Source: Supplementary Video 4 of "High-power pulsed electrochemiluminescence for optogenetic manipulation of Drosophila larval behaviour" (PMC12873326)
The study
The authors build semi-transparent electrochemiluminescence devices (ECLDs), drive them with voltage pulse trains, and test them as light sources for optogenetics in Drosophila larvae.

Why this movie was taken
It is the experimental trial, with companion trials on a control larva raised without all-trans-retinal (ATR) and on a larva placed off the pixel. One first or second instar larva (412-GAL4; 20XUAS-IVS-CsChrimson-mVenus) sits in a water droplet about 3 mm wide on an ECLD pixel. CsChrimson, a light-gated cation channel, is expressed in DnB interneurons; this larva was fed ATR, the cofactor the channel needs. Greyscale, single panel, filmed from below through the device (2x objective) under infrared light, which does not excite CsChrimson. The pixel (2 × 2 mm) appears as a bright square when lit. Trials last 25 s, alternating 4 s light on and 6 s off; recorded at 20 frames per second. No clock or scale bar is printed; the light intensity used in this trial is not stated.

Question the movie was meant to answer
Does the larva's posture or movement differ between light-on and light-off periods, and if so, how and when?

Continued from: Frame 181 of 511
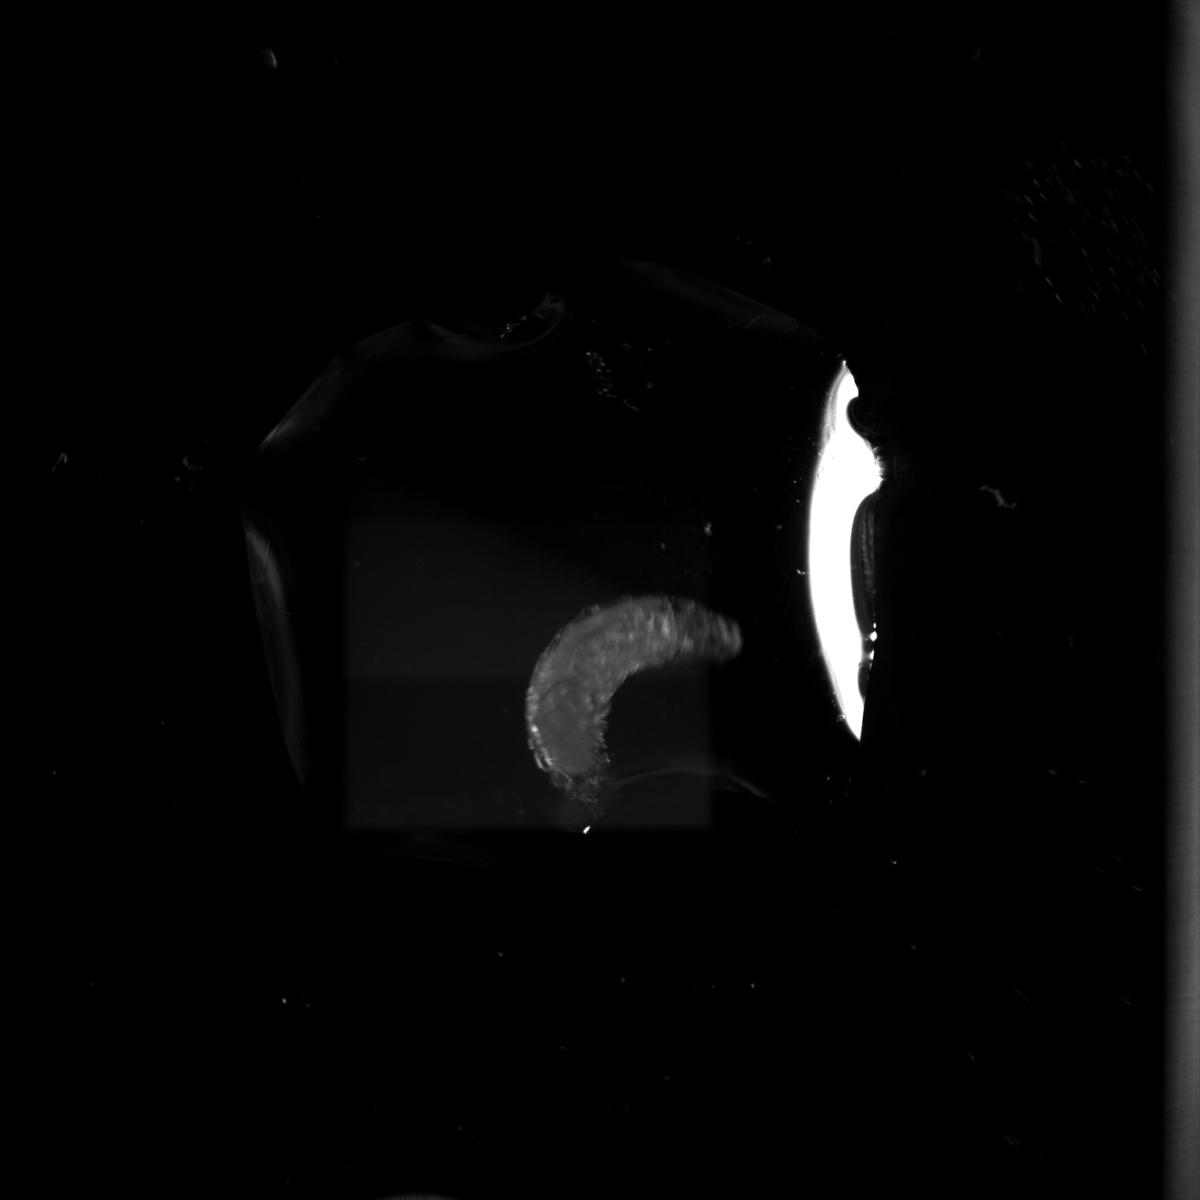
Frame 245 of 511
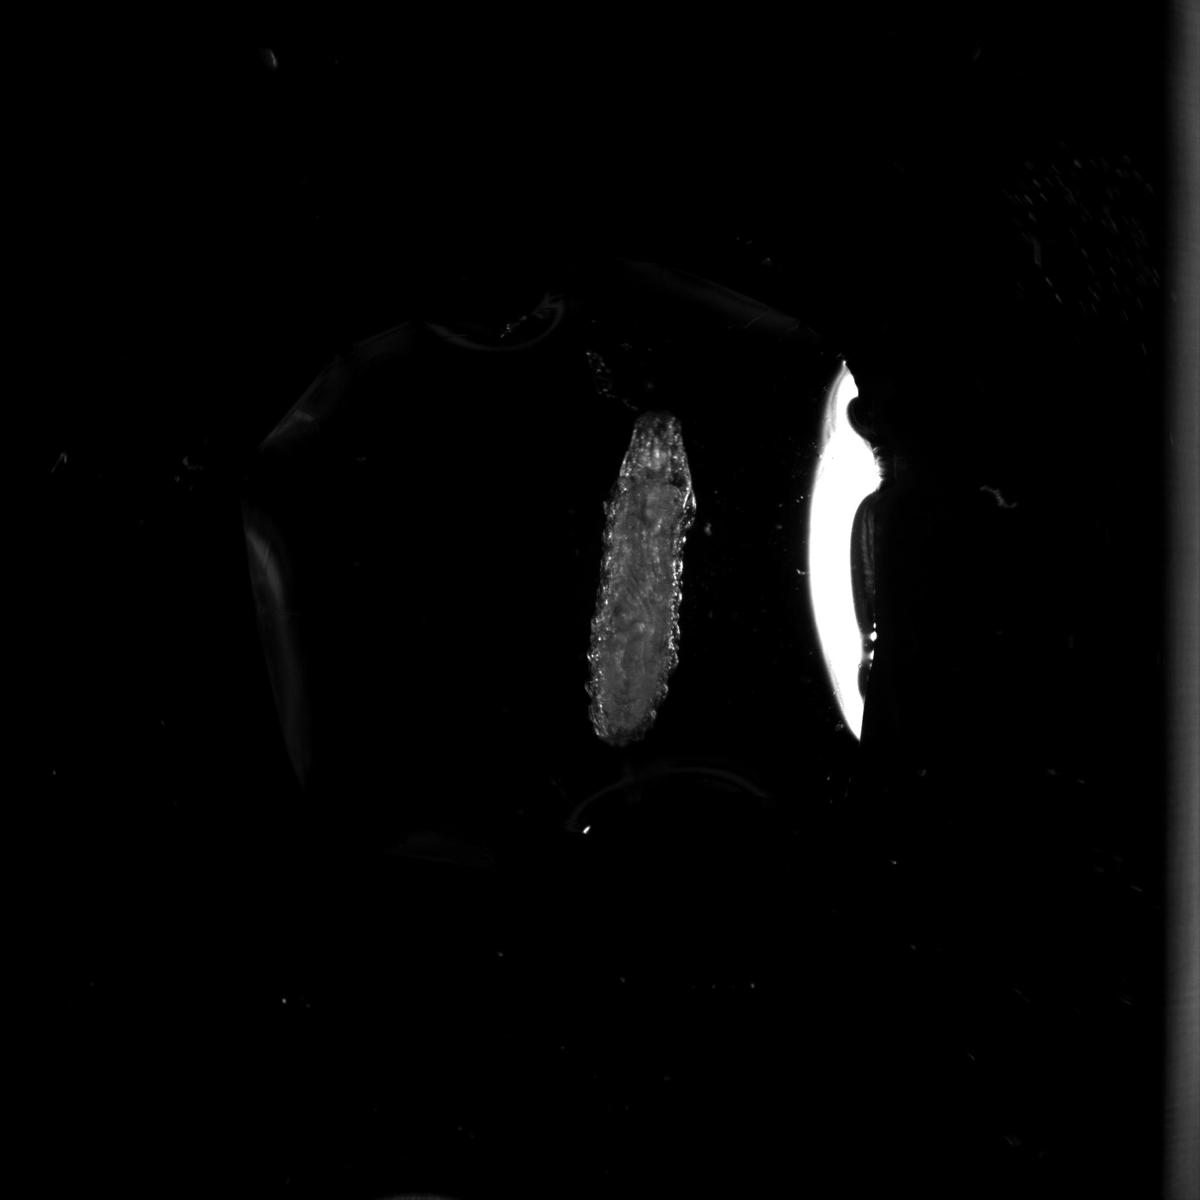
The larva has released the C-bend and stays straight in the dark, which supports light dependence more than the opening seen under light did. The release is stepwise. The curve first holds for about 0.25 s, the head half then swings outward, and at about 0.7 s after light-off the body whips through a brief S shape, with the tail half flexed toward the opposite side, before it lies nearly straight at about 1 s. It then stays without bending for roughly 2 s, lengthening slightly, and small folds line both flanks, consistent with more balanced left and right muscle tension.

CsChrimson closes much faster than this, so circuit activity probably outlasts the light. The pause, the speed of the whip and the counter-bend favour active contraction of the opposite flank in part, not only passive relaxation. The larva is clearly not paralysed: it also shifts along its axis toward the tapered end, and the tail tip at the other end withdraws. This again supports the tapered end as the head.

The larva was curved before the pulse, so straightness is not simply a return to baseline. Spontaneous straightening remains possible until another pulse repeats the bend.

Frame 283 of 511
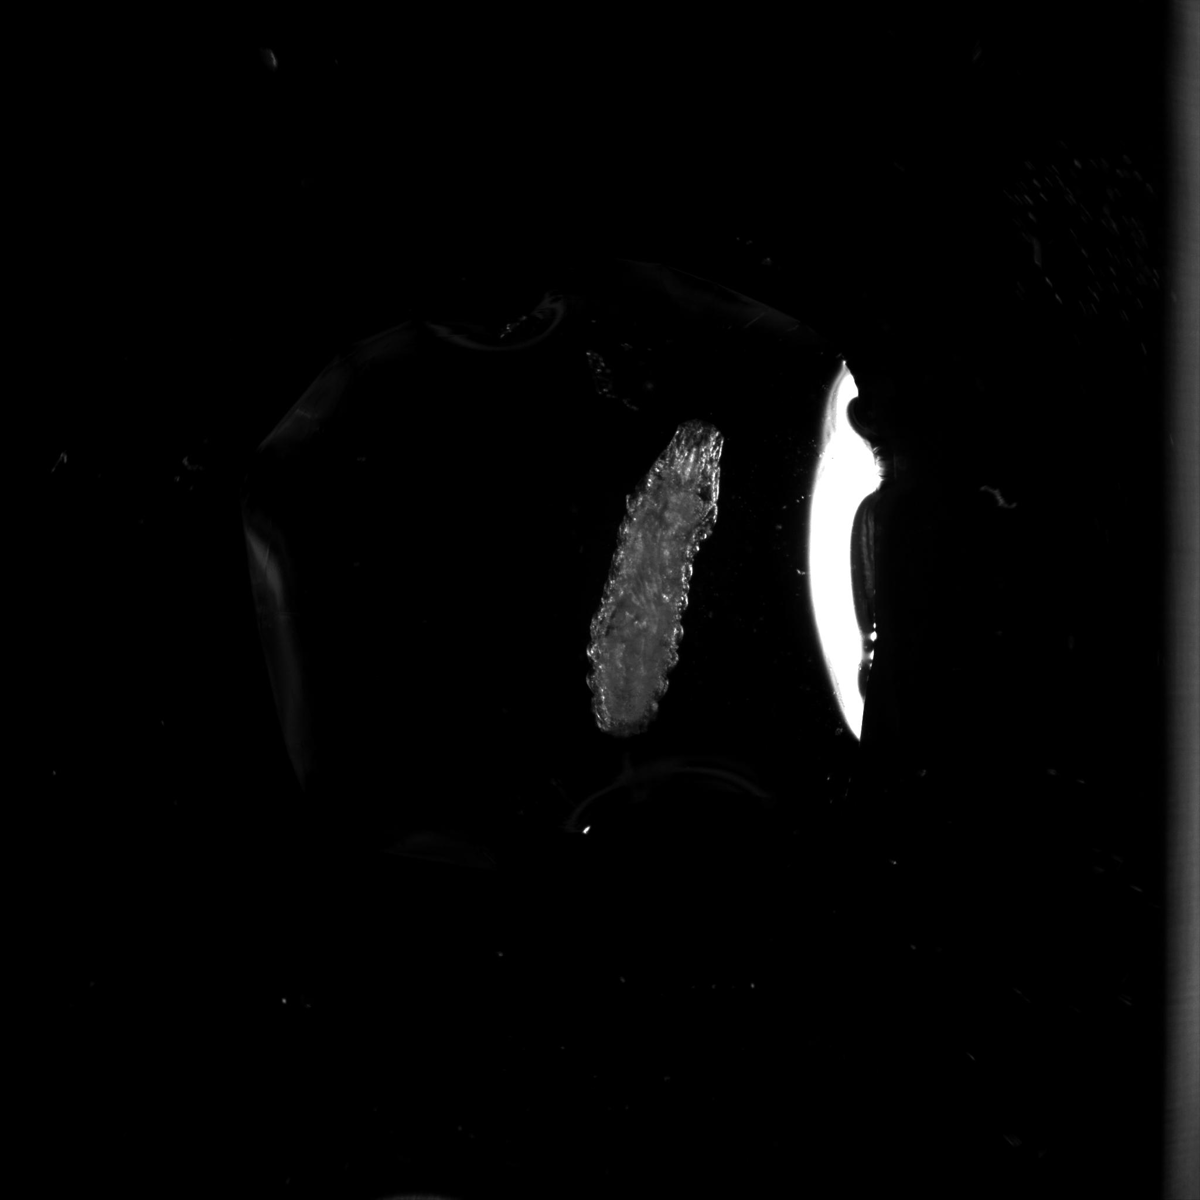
The larva remains without a C-bend in the dark, about 5 s after light-off, but it is not still. Over about 1.9 s the tapered end swings slowly and steadily to one side, by roughly a tenth of a body length, while the blunt end stays nearly in place and draws in only slightly. The body shortens a little, and folds gather on the flank it turns toward. This fits mild one-sided shortening of muscles in the tapered half, probably an exploratory head turn, and again modestly favours that end as the head. No contraction wave travels along the body.

CsChrimson should have closed seconds ago, so this motion probably comes from the larva's own motor circuits. It resembles the slow creep before the first pulse and differs from the fast, deep bending under light in both speed and size. The larva can therefore move in the dark, making its lack of a C more informative. The next pulse, due in about 1 s, will test the response from a straighter start.

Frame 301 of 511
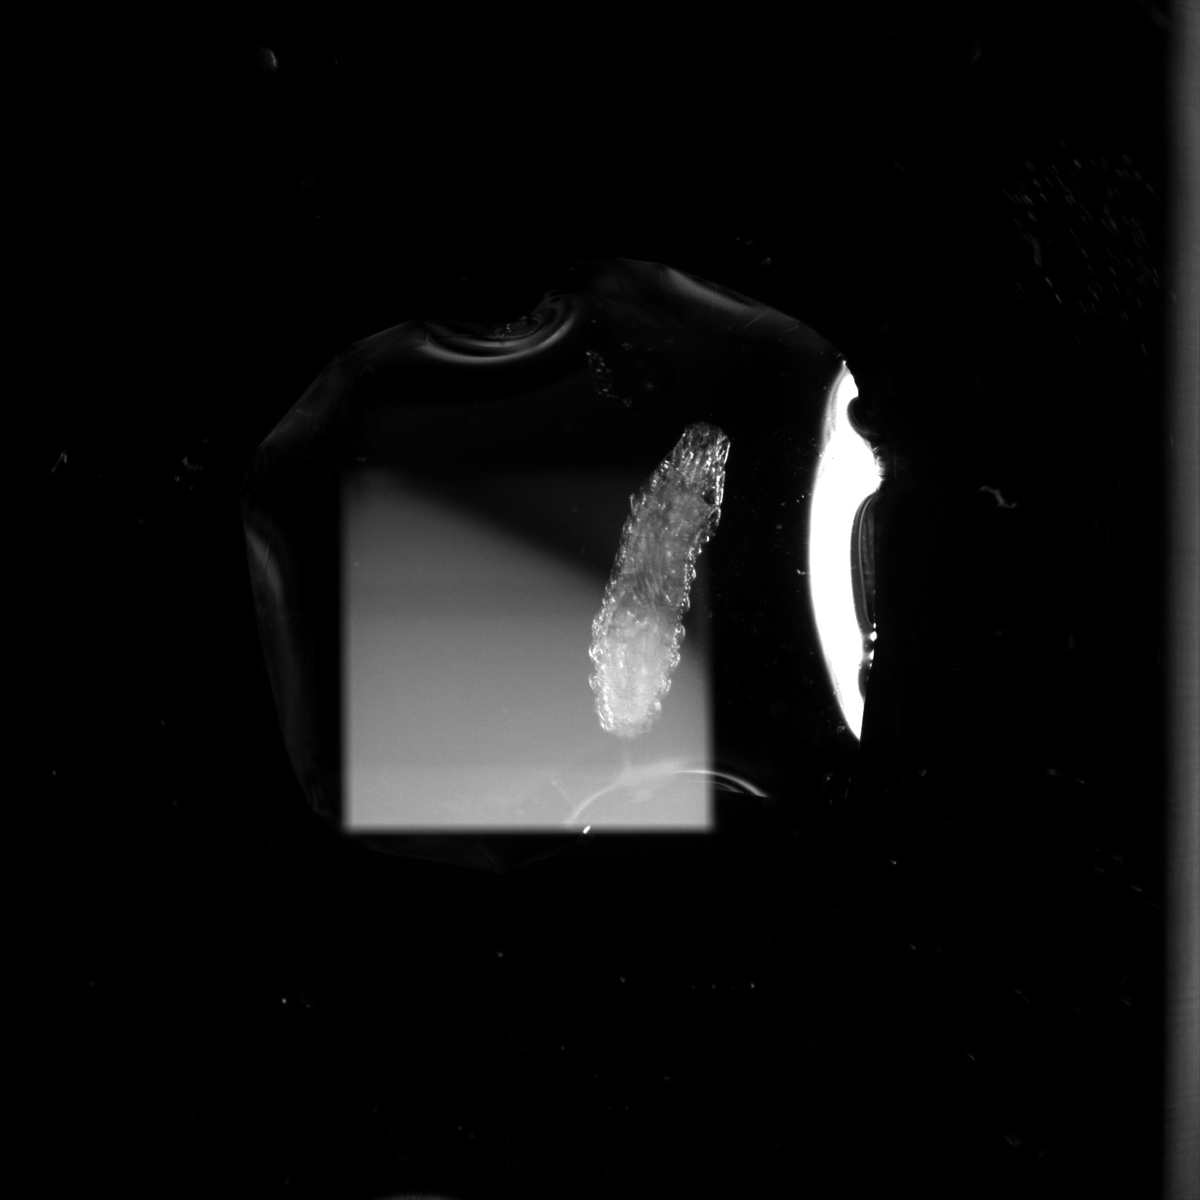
The larva has finished the dark interval without bending into a C again, so its strong bending has so far been confined to the light period. Over the last 0.9 s the blunt end stays in place and only the tapered tip creeps sideways, by a few percent of body length. This is probably the tail of the slow exploratory turn, driven by the larva's own motor circuits.

The second pulse has now been on for at most about 0.05 s. CsChrimson in lit DnB neurons should already be opening, but the body shows no response yet, which is expected given the delay of about 0.65 s last time. The blunt half again lies over bright pixel, while the tapered half crosses a dim region and projects past the edge. If that end is the head, DnB neurons in the anterior nerve cord may receive weaker drive. Starting nearly straight, the larva now offers a cleaner test of whether light triggers the bend.

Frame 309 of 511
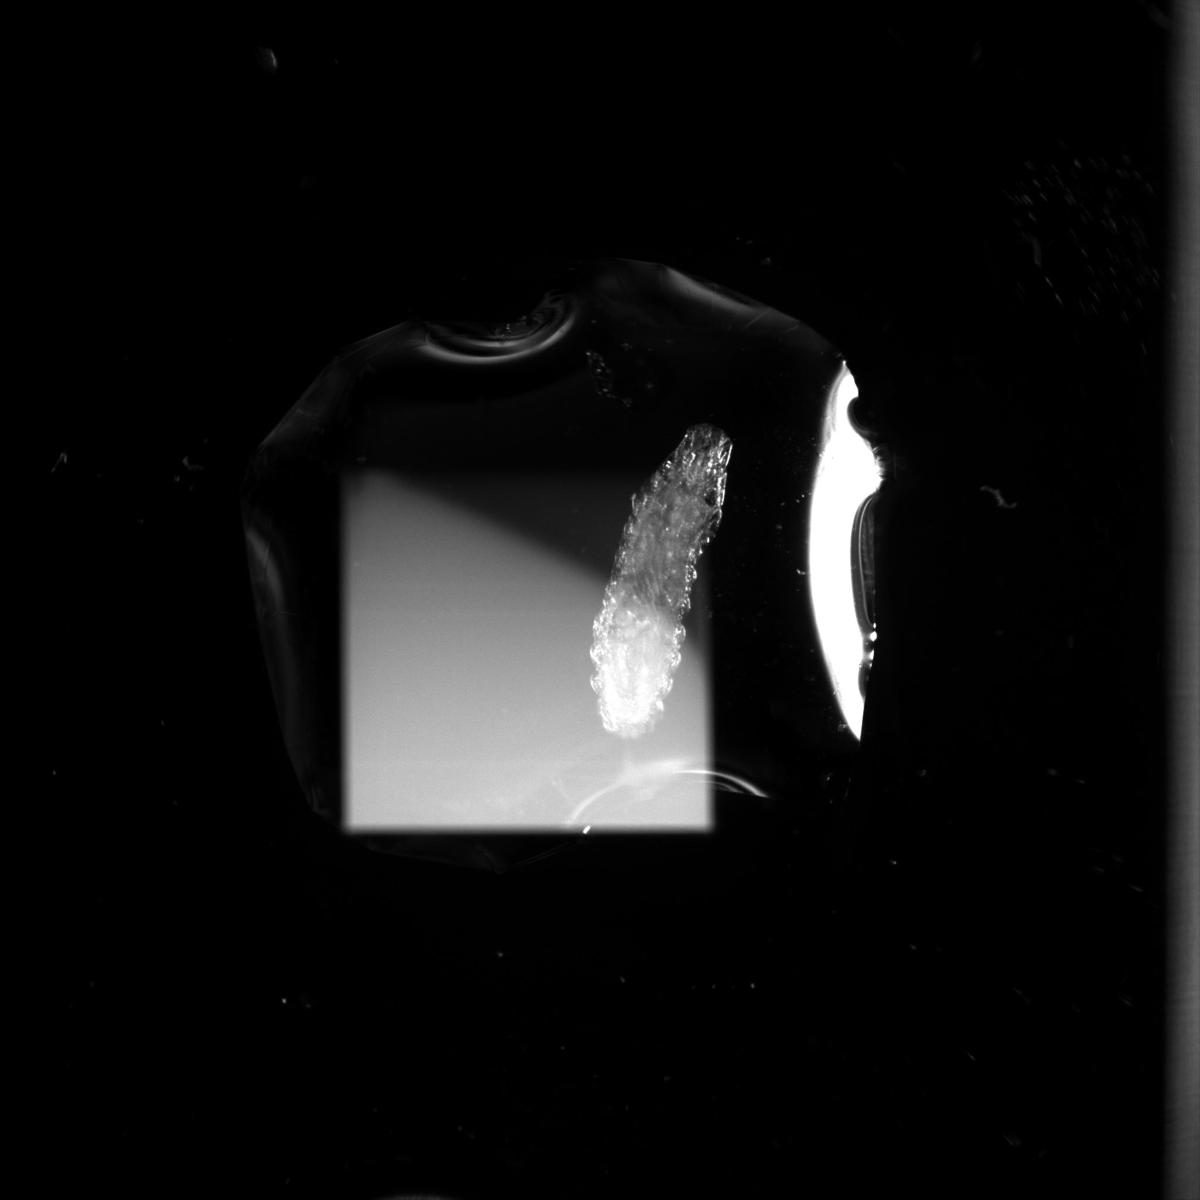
The larva has still not turned the second pulse into a bend. Over about 0.4 s of light its body stays nearly straight, the folds along both flanks do not deepen on either side, and the tapered tip drifts by only about one percent of body length. That drift continues the slow creep seen in the dark and does not speed up with the light, so it is probably spontaneous.

The pixel reached nearly full brightness just after the last note, so that note probably caught the onset, and this silence is still shorter than the delay of about 0.65 s in the first pulse. CsChrimson should have opened long before now, so the wait again points downstream, probably to DnB neurons gradually recruiting premotor and motor circuits. The first pulse does not seem to have primed the circuit for a much faster response. The next half second is the real test: a bend then would match the earlier timing.

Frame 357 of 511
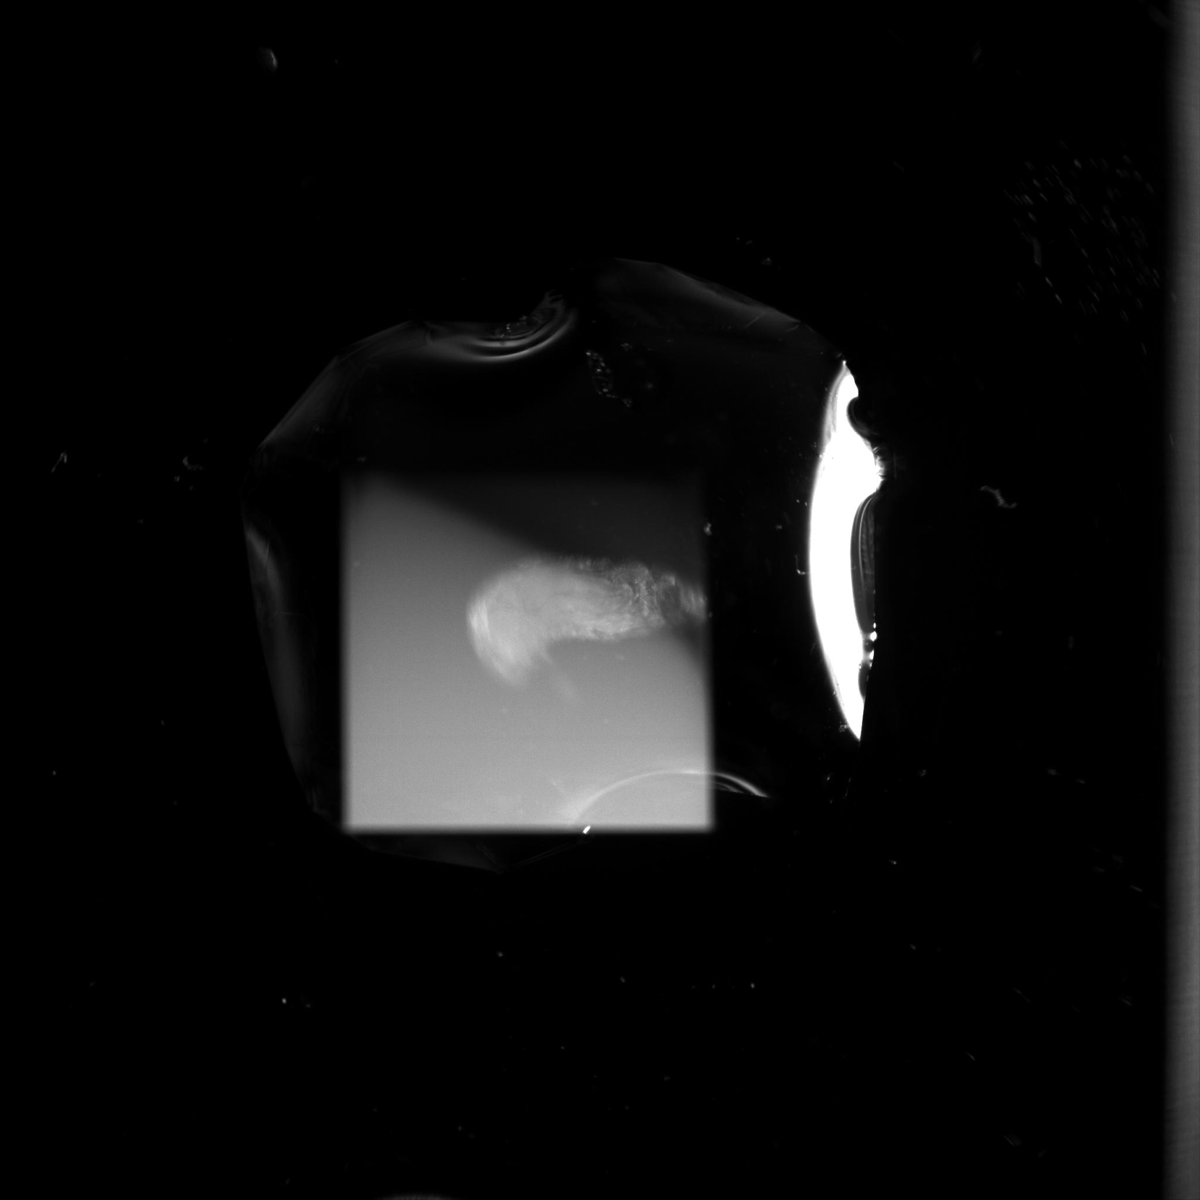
The second pulse has now driven the nearly straight larva into a C, so the light-period bend repeats and does not need a curved starting posture. The tail tip starts to extend at about 0.65 s, matching the delay in the first pulse. The first movement is not a C: by 1.2 s the two halves flex to opposite sides in an S, and at about 1.65 s the head half whips across. The larva holds a moderate curve from about 2.0 to 2.3 s and reaches a deep C by 2.5 s, which then tightens into a blurred hook as it shifts toward the pixel centre. The deep C arrives later than in the first pulse; perhaps DnB drive must first overcome balanced tension or competing motor activity.

As the C deepens, a thin dark line, probably a tracheal trunk, again appears just inside the convex flank. The body is therefore probably starting to turn about its long axis, though the blur leaves the amount unresolved.

Paired dark rods lie behind the two-lobed tapered tip, as mouth hooks would, and the blunt end pushes out a forked tip like the spiracle-bearing tail. The tapered end is thus very probably the head, so at light onset its half lay over the dim region and past the pixel edge.

